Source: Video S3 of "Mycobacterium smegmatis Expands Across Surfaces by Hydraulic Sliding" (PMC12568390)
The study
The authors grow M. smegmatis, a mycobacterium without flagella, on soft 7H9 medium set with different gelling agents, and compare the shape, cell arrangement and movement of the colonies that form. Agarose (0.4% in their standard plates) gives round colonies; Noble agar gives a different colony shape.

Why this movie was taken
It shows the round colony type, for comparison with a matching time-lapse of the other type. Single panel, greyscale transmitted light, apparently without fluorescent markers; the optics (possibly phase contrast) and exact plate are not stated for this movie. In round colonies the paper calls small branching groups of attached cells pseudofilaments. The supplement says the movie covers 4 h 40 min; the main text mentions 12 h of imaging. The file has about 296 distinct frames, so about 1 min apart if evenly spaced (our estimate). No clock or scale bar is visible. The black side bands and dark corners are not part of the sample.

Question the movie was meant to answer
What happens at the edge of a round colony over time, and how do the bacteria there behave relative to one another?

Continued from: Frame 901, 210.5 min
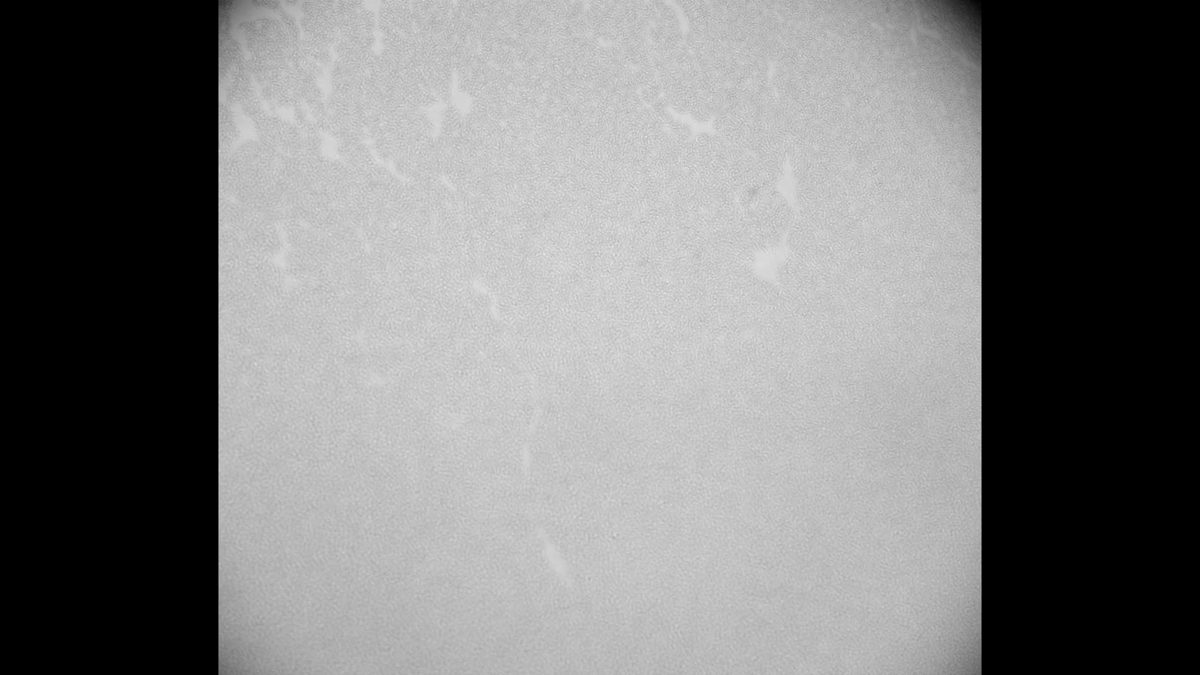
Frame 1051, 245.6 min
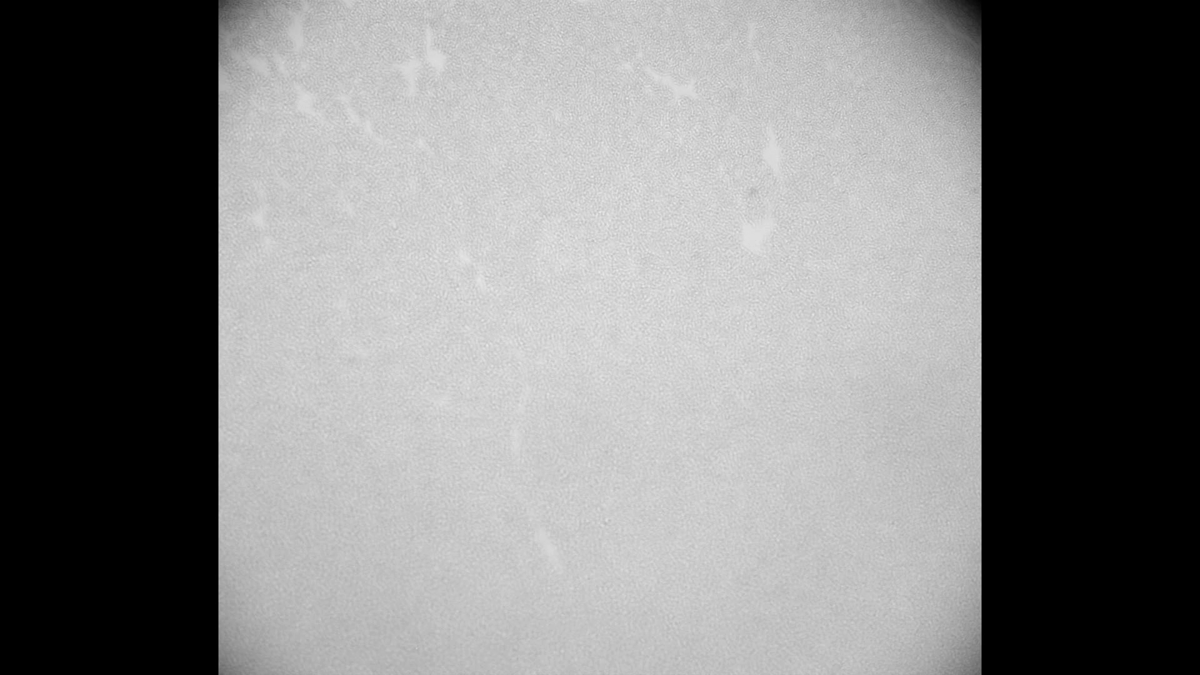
The colony keeps expanding through what is probably distributed growth, and some new cell material also seems to be filling gaps. The gaps nearest the front move steadily outward, again more than twice as far as the deepest crack. The mesh between them lengthens by about 8%, as in each of the two previous intervals of this length, and sideways stretch averages well under 1%, with about 2% between two neighbouring gaps. Outward expansion has therefore not slowed.

Meanwhile, the largest interior gap loses its slender arms, becomes more compact and shrinks by another 10–20%, although the mesh around it is being stretched. Fading contrast alone would not produce this, so cells are probably growing or being pushed into it, closing narrow arms first where they face each other across little space. A hooked slit appears to break into two small openings, but at this contrast that could be a focus effect.

The surviving gaps keep their relative order, so cells are still carried along without large-scale mixing.

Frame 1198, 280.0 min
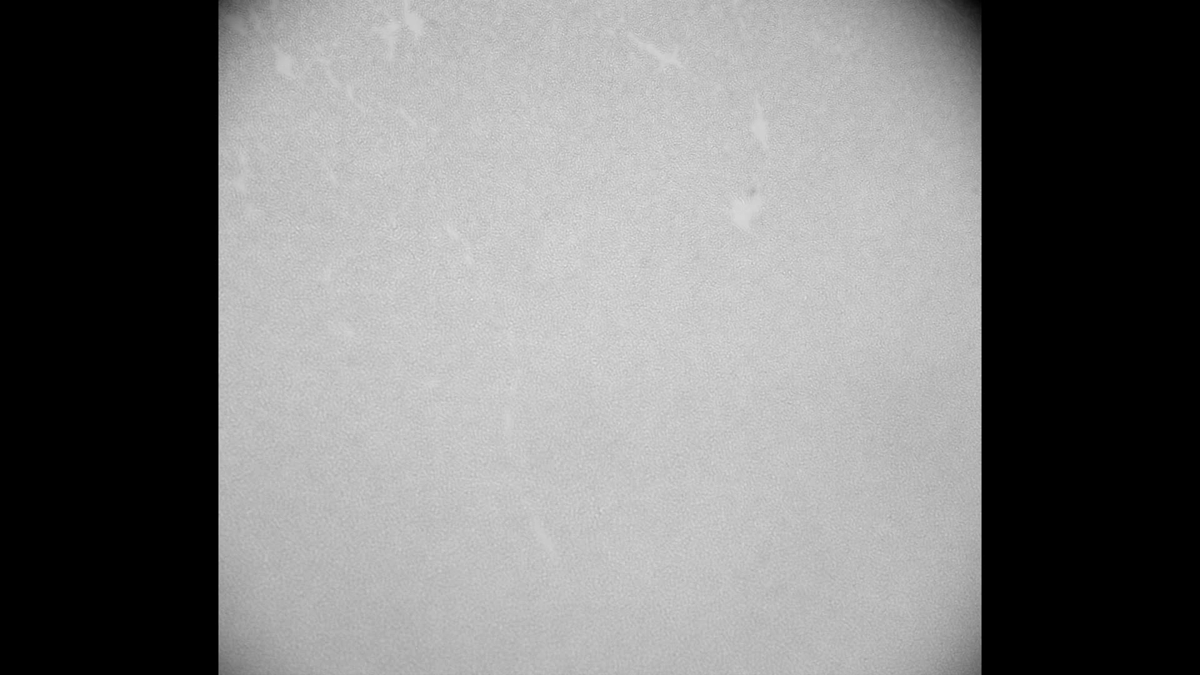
Distributed growth is probably still expanding the colony, at about the same rate as in the previous 35 minutes or slightly less. Gaps nearest the front move outward steadily, the middle crack about half as far, and the deepest crack only about a third as far. The mesh between them lengthens by 6–7%, with almost no sideways stretch on average. The sheet in view slides more slowly as a whole than an hour ago, probably because only cells far behind the front remain in view, so less growing mesh lies behind them to push.

Pore filling gains support from the largest gap. It becomes notched and loses roughly another sixth of its area, so it now has only about half the area it had near 110 min, although a fixed speck overlaps its edge. Cells are probably entering it unevenly. Small openings narrow to faint streaks, but two that seemed separated come to look joined again, so fine slits remain too faint to judge.

Surviving gaps keep their order, so attached cells move without large-scale mixing. While the front was visible, its pseudofilaments advanced together without lasting scouts; its later behaviour is untested.

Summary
*M. smegmatis* has no flagella, so this colony spreads by sliding. Cells probably push their neighbours outward as they elongate, while a waxy envelope and a thin water film reduce friction with the gel. Links between cells carry the force through an apparently single-layered mesh.

At 0 min, branching chains form an open network at the rim. Most of the edge stays pinned until about 16 min, although one sector bulges from about 13 min. The sheet then lurches four to five cell lengths in about a minute and keeps sliding at a falling pace until about 48 min. A mark on the gel stays still from about 8 to 115 min, so this is not stage drift. From about 35 min onward the mesh stretches outward by 6–8% per 35 min, and rim gaps move farther than deep gaps. The front has largely left view by 175 min and fully by 210 min, while the interior keeps stretching to 280 min. Between 112 and 280 min the tissue in view gains roughly 45% in area, about half of what a three-hour doubling would give. Slower growth, pore filling or undetected layering could explain the shortfall.

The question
The edge advances as one connected, fairly smooth front, pushed from behind, and its bacteria move with their neighbours. Small clusters and knobs briefly lead, then rejoin the line. One rim arch snaps at about 30 min, and a piece stands just ahead of the rim with no visible link from about 35 to 57 min, yet it travels with the sheet until a neighbouring chain meets it. No cells or clusters were seen to escape for good. Compare 0, 87.7, 111.6 and 139.6 min, where rim clusters, narrow tethers and a thin bridging strand persist in order between the later three. Frames up to 280 min show that interior gaps also keep their relative order.

The movie answers clearly at cluster scale until about 140 min, but only partly overall: single cells cannot be followed, the front leaves view, and attachment is inferred from shared movement. In the matching movie of the digitate type, a smooth-edged finger advances with dark aggregates inside it, but its cells are not resolved well enough to compare links.

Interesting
1. The edge moves by hold and release. The slide after 16 min covers roughly 35–40 cell lengths while the visible mesh grows only several percent, so stored pressure from behind probably drove it. Local pinning of the front is known in other bacterial colonies [PMC6513619]. I am confident of the slip, less so of what held the rim. Beads in the gel, humidity control and imaging of the water film at the rim would test it.

2. After the release, expansion is strongly directional: about 40% outward but only a few percent sideways from 112 to 280 min. During the fast slide itself, sideways and outward stretch were similar. A uniformly growing disc would stretch equally both ways, so later expansion may be concentrated in a marginal belt. Labelling new cell wall from centre to rim would test it.

3. Large gaps travel with the sheet for hours, so they are not fixed gel features, and they close slowly: the largest loses about half its area between 112 and 280 min while the mesh around it stretches. Cells probably grow or are pushed in, while attachments or trapped fluid slow this. Laser-cutting bordering chains and a fluorescent dye would separate these.

4. Rim chains look open and spiky at 0 min but form compact lobes by 87.7 min, and some openings between lobes become bridged soon after 92 min. Growth within chains, adhesion or water-film tension may draw cells together. Confidence is moderate. Refocused single-cell imaging and glycopeptidolipid mutants could test this.

